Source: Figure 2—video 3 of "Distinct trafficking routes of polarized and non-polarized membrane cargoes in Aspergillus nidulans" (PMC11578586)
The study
The authors switch on fluorescently tagged plasma membrane proteins in living fungal cells and follow them from synthesis onwards. They compare two cargoes, the R-SNARE SynA (orthologue of yeast Snc1/2) and the purine transporter UapA, and test which secretory components each needs.

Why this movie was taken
It is part of the basic description of how newly made cargo looks and behaves inside wild-type cells. mCherry-SynA (magenta) is expressed from the alcA promoter, which is off in glucose and on in fructose; the cell was filmed after 3 h of derepression. Only the SynA signal is shown; the caption does not say whether UapA-GFP is also present in this cell. One panel, live spinning-disc confocal microscopy, maximal intensity projection of deconvolved z-stacks. The printed clock runs from 0:00:00.000 to 0:02:31.750 (about 2.5 min). Scale bar 5 µm. No structures are labelled.

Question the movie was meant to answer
What kinds of structures does newly made SynA label in the cell, and how, if at all, do they move over time?

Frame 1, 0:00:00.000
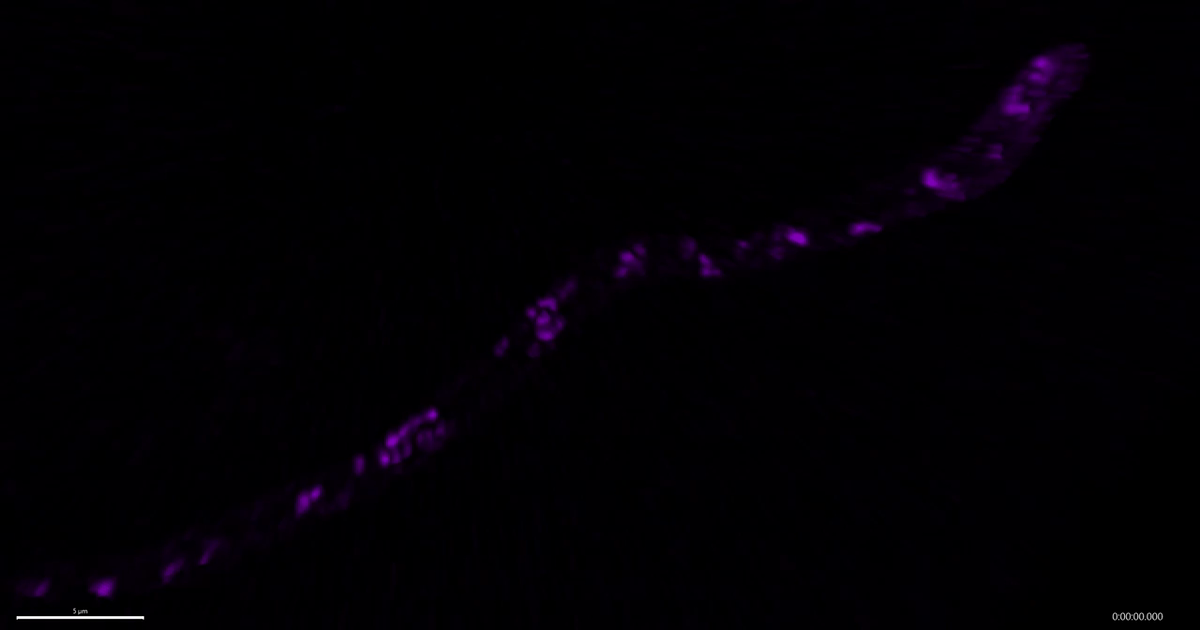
This cell is a hypha of *Aspergillus nidulans*, a tube about 2 µm wide that grows by delivering membrane and wall enzymes to its tip. SynA is a tail-anchored R-SNARE that rides on secretory vesicles and pairs with plasma membrane SNAREs to drive their fusion. From other work, such cargo is inserted into the ER, passes through Golgi cisternae that are scattered along the hypha rather than stacked, and leaves the late Golgi in RAB11 carriers, which motors take along microtubules and then actin to the apex. Endocytosis just behind the tip recycles SynA. Switching on the alcA promoter makes a fresh pool of mCherry-SynA, so the movie can ask which compartments it occupies and whether they move.

After 3 h of derepression, SynA sits mostly in discrete internal membranes along the whole hypha: single puncta, short rods, and two clusters, one rosette-like and one about 2–3 µm long with beaded rows. Their size and scatter suit Golgi cisternae, though endosomes are possible without a marker. The broader end, probably the growing tip, holds puncta over a faint haze but no dominant apical cap, and the cell outline is only weakly labelled, so little SynA seems to have accumulated at the surface. One frame cannot show movement.

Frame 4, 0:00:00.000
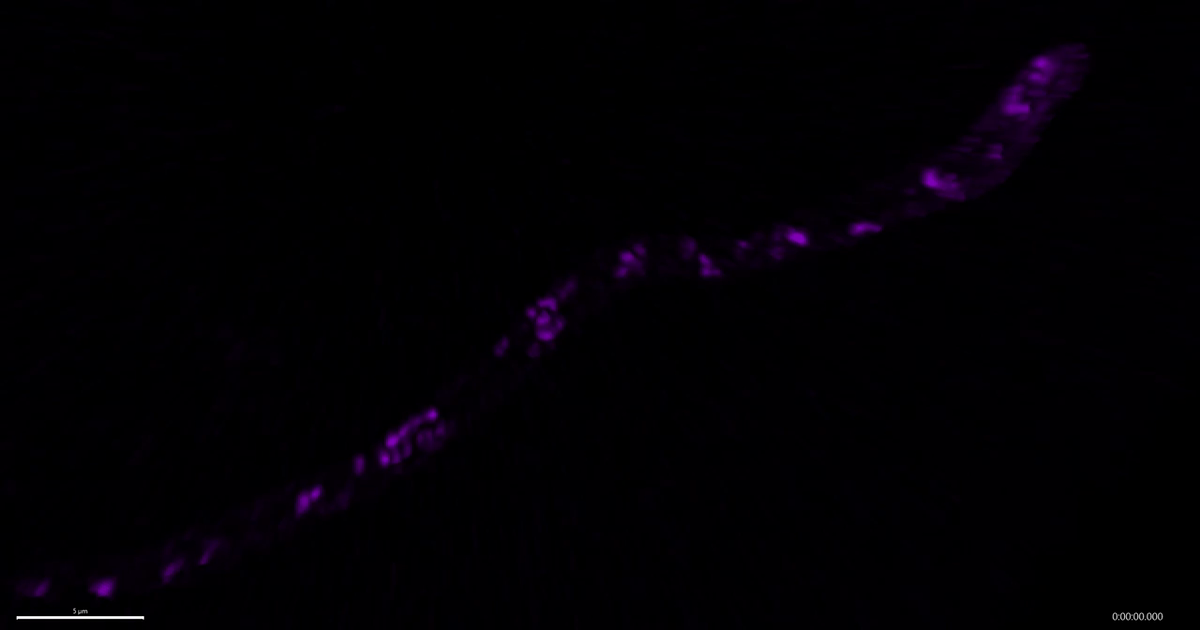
The hypha shows no change here, and none should be expected: the clock still reads 0:00:00.000, so this is the same time point shown again, with no biological time elapsed. Every SynA-labelled punctum, the rosette-like cluster, the beaded cluster and the structures near the probable tip keep the same positions and shapes. That sameness cannot be taken as evidence that these membranes are anchored or slow. Whether SynA sits in nearly stationary Golgi-like cisternae, in moving carriers or in both stays open until the clock advances.

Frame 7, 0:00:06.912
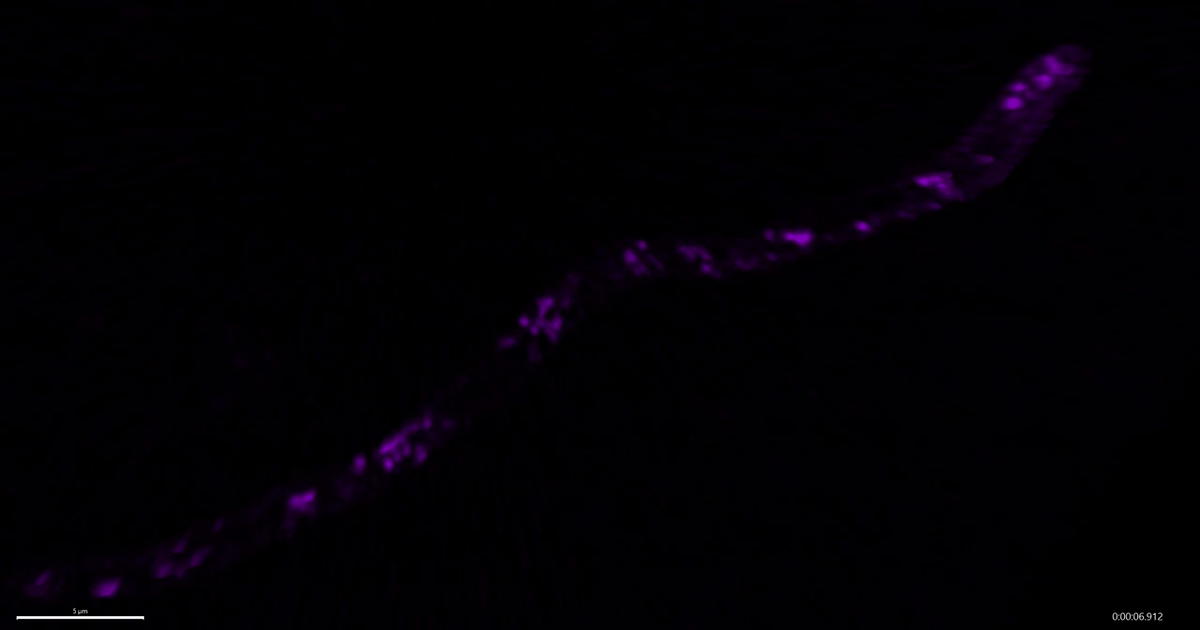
The SynA-labelled membranes stay in their neighbourhoods over these 6.9 s but rearrange locally, so the compartments are held in place without being rigid. The rosette-like and beaded clusters keep their positions along the hypha, while the rosette opens into a branched pattern and the beaded rows become more compact. Most recognisable elements outside the clusters shift by only a few tenths of a micrometre. This favours Golgi cisternae, which in other *A. nidulans* work wander only slowly, over freely running endosomes, which motors carry at a few micrometres per second.

Near the probable tip, puncta redistribute and several now lie closer to the apex, perhaps through short-range movement or cargo passing between compartments, but single elements cannot be matched with confidence. Elements that seem to merge may merely overlap in the projection. Fast carriers could have passed between these two time points. No surface outline or apical cap has built up.

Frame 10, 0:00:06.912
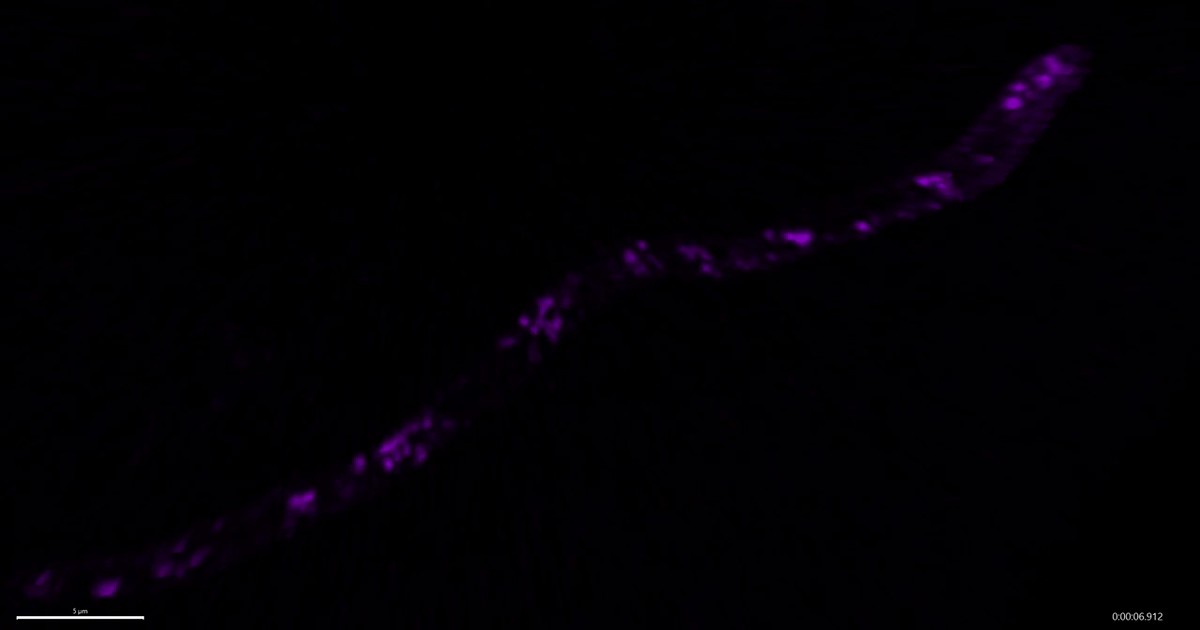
The hypha shows no change, because the clock still reads 0:00:06.912 and this is the same time point held on screen. Every SynA-labelled membrane, including the branched rosette, the compact beaded cluster and the puncta near the probable tip, keeps its place and shape, which says nothing about whether these compartments are anchored.

The spacing of the time points does limit what the movie can show. In other *A. nidulans* work, organelles that ride on early endosomes average about 1.7 µm/s in runs of about 4 µm (PMC9882315), so a typical run lasts only two to three seconds. If the time points continue about 6.9 s apart, as the first step and the total length suggest, such a run would begin and end between two views. The movie can therefore follow slow, Golgi-like membranes, but it would probably miss the runs of fast carriers. Their apparent absence should not be read as evidence that SynA avoids them.

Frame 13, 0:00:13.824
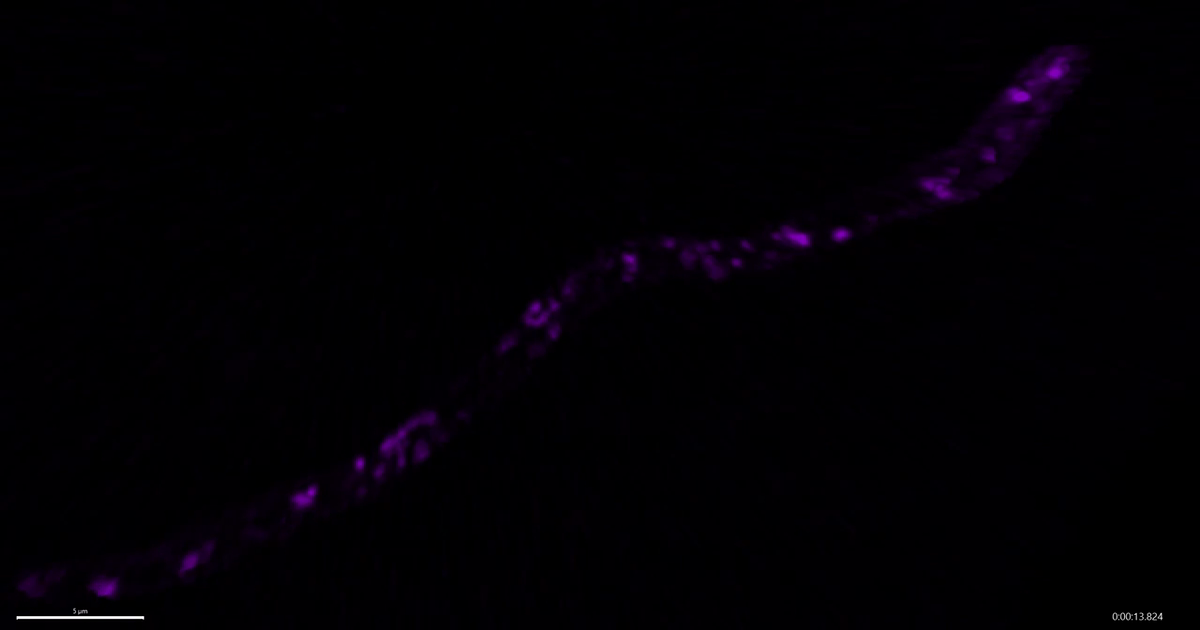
The SynA-labelled compartments keep their neighbourhoods for another 6.9 s but continue to remodel, as expected of Golgi-like membranes that are loosely held rather than fixed. The rosette now looks like a ring a little under 1 µm across, and the beaded cluster has resolved into a curved, nearly continuous band about 2.7 µm long. Both forms would suit fenestrated or tubular Golgi cisternae, although a large endosome could also give a ring, and neighbouring puncta can join up in projection.

One bright punctum behind the tip region appears to move about 0.9 µm away from the apex, toward a rod that stays almost in place. If it is the same structure, its net speed is roughly 0.13 µm/s, far below sustained motor-driven endosome runs, though a short run with a pause would fit too. New puncta appear near the tip, probably by local movement or refilling, yet SynA still forms no apical cap.

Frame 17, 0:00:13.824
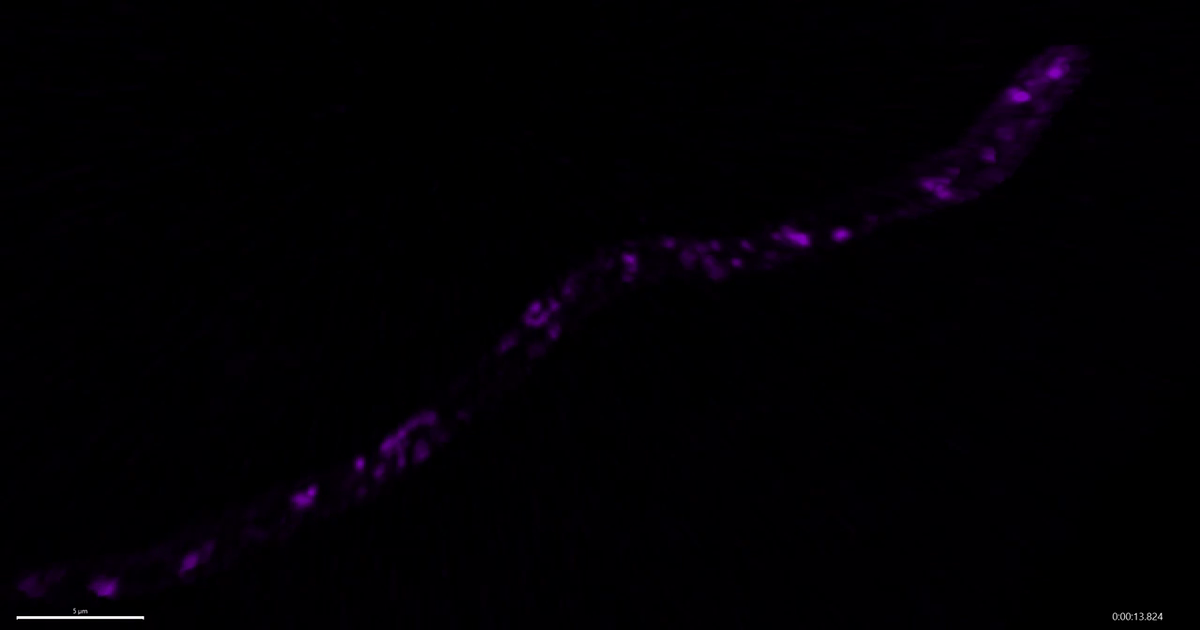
The hypha has had no time to change, because the clock still reads 0:00:13.824 and this is the same time point held on screen. The unchanged ring, curved band and tip puncta therefore say nothing about how stable these membranes are.

The held view does show where SynA is not concentrated. No strong ER network stands out, and the ring, a little under 1 µm across, is too small for a nuclear envelope, since *A. nidulans* nuclei are usually about 2–3 µm wide. The ring also looks open on one side, with separate puncta beside it, which suits a curved or fenestrated Golgi cisterna somewhat better than a closed endosome, although projection could produce the same shape. Most visible SynA has thus probably left the ER and sits in post-ER compartments, while the faint haze could still include ER, small vesicles or some surface protein.

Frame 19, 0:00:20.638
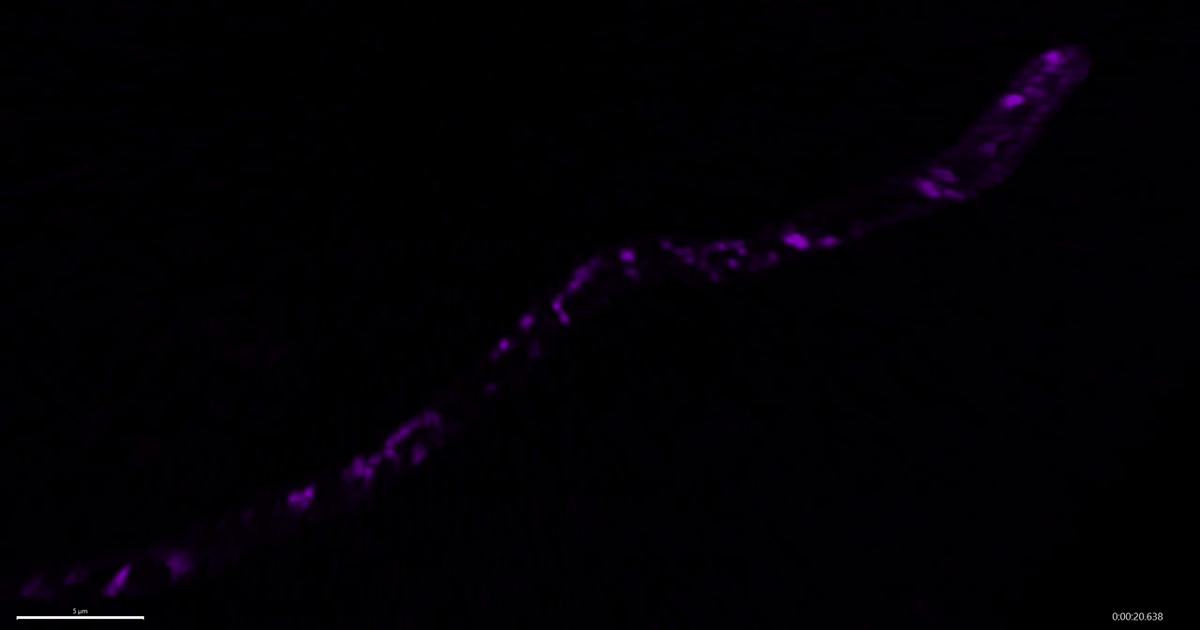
SynA-labelled membranes in the middle of the hypha reorganise strongly within 6.8 s. The ring is gone, and its neighbourhood now holds a hooked element, a rod just over 1 µm long on the tipward side and separate puncta on the other. Either a tubular Golgi cisterna opened and stretched, or several small membranes that had lain together moved apart; movement during z-stack capture could also distort their shapes. My earlier reading of the ring as a curved or fenestrated cisterna is therefore weakened. In other *A. nidulans* work, Golgi cisternae mature over a minute or more, so this looks like movement or deformation rather than maturation.

The curved band nearer the rear largely persists, so remodelling is uneven along the hypha. The bright punctum behind the tip region, now dimmer, seems to have moved another 0.5 µm away from the apex, closer to the rod, at about 0.08 µm/s, which supports slow drift over a motor-driven run. SynA still forms no apical cap.

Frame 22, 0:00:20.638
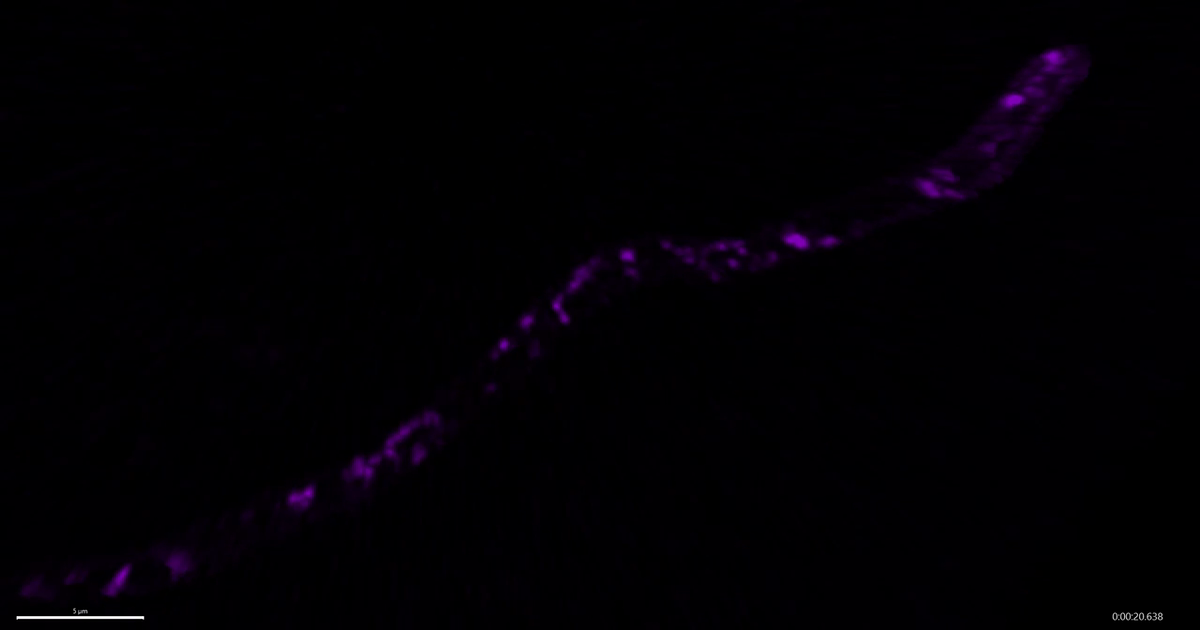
The hypha has had no time to change, because the clock still reads 0:00:20.638 and this is the same time point held on screen. The hooked element, the tipward rod, the curved band and the tip puncta are all where they were, which says nothing about whether the recent remodelling has stopped.

The held view does show that SynA compartments are spread along nearly 50 µm of hypha, but unevenly. Crowded stretches alternate with stretches a few micrometres long that hold only faint signal, including one just behind the tip region. Nuclei or vacuoles may fill some of these gaps and exclude other membranes, but neither is labelled. This spread suits Golgi cisternae, which in other *A. nidulans* work are scattered along the hypha, and suggests that SynA is not confined to apical membranes, though endosomes could be similarly dispersed.

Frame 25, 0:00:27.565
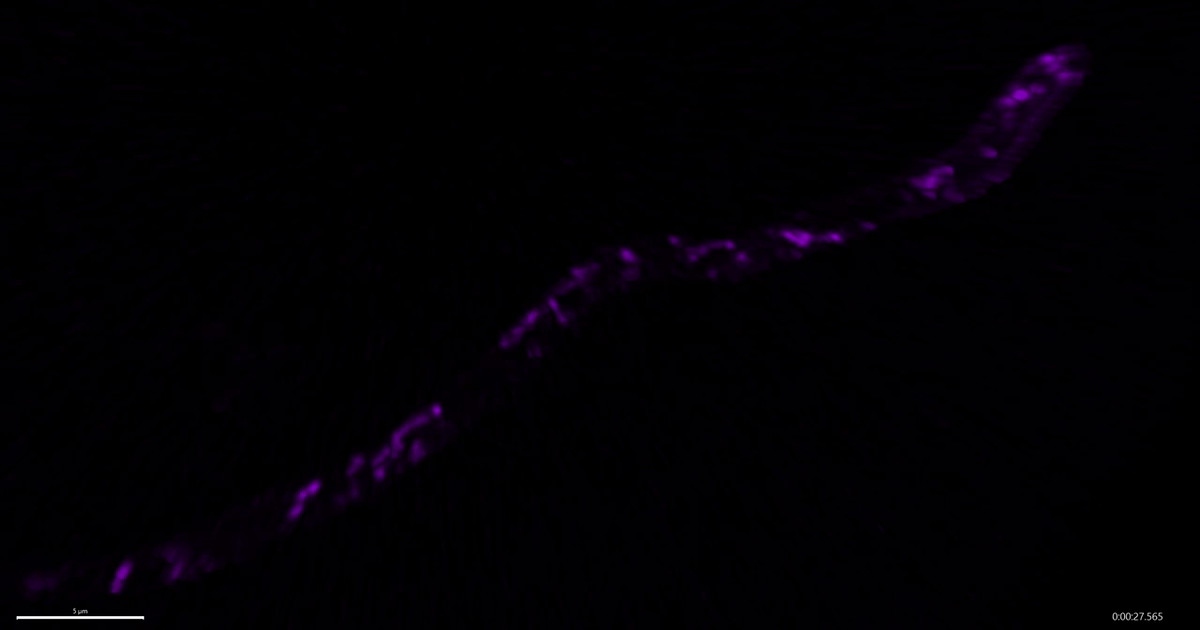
SynA-labelled membranes are changing between compact and elongated forms while holding their places along the hypha, which fits flexible tubular or fenestrated Golgi cisternae. Behind the hooked element, two puncta give way to a beaded rod about 2 µm long along one side of the cell, and toward the rear a compact cluster becomes a slanted, beaded rod a little under 2 µm long. Cytoskeletal motors may be stretching these membranes, or separate cisternae may simply have lined up; the projection cannot show whether they are continuous.

The hook straightens into a short rod almost in place, so it probably is one deformable compartment. The curved band persists again and ends in a bright punctum on its tipward side, while the cluster just behind it separates into smaller pieces.

Several puncta now lie close to the apex, perhaps through local arrival or refilling, but they remain discrete and SynA forms no continuous apical cap.

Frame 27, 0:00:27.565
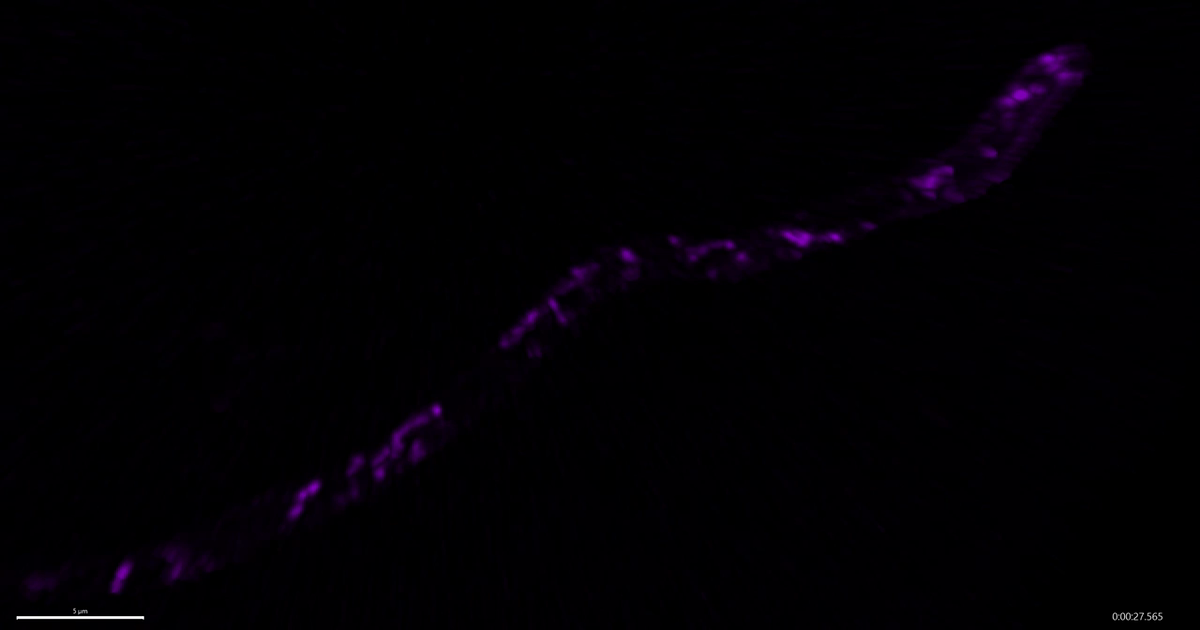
The hypha has had no time to change, because the clock still reads 0:00:27.565 and this is the same time point held on screen. The unchanged beaded rods, curved band and puncta near the apex say nothing about whether remodelling has paused.

The held view does show how the elongated SynA membranes are oriented. The curved band and the beaded rod in the middle of the hypha lie roughly along its long axis, as would be expected if motors stretched them along microtubules, which in other *A. nidulans* work run mostly lengthwise. The short rod that replaced the hook, and another about 1.2 µm long near the rear, lie steeply across the axis instead. Pulling along lengthwise tracks therefore probably cannot explain every shape. Some may be flexible or curved Golgi cisternae seen at different angles, and neither cytoskeleton nor Golgi is marked here.

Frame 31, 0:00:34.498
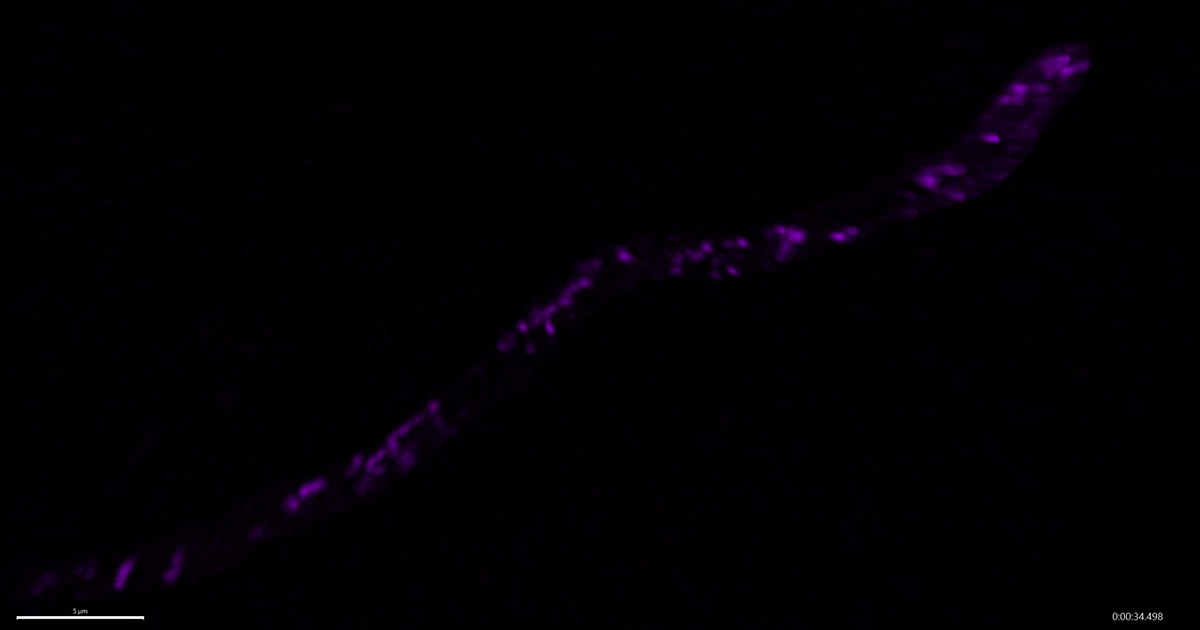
SynA-labelled membranes keep switching between elongated and punctate forms, and here one goes from strand to puncta. Tipward of a nearly stationary punctum at the hypha's bend, a thin strand about 1.7 µm long gives way to several separate puncta in the same stretch. A tubular Golgi cisterna may have broken up or drawn into beads, or a row of small cisternae may have scattered; the projection cannot separate these. Just ahead, the bright compact cluster gains a side arm across the hypha.

The changes run both ways: toward the rear, a diffuse cluster condenses into a short rod about 1.2 µm long, while its neighbouring rod barely moves. Such reversals suggest ongoing deformation and local movement rather than progressive conversion of rods into vesicles.

The curved band persists but looks more beaded. Near the tip, a punctum may have shifted about 0.5 µm, again slowly. Puncta now lie against the apex itself, perhaps as arriving carriers, but SynA still forms no continuous cap.

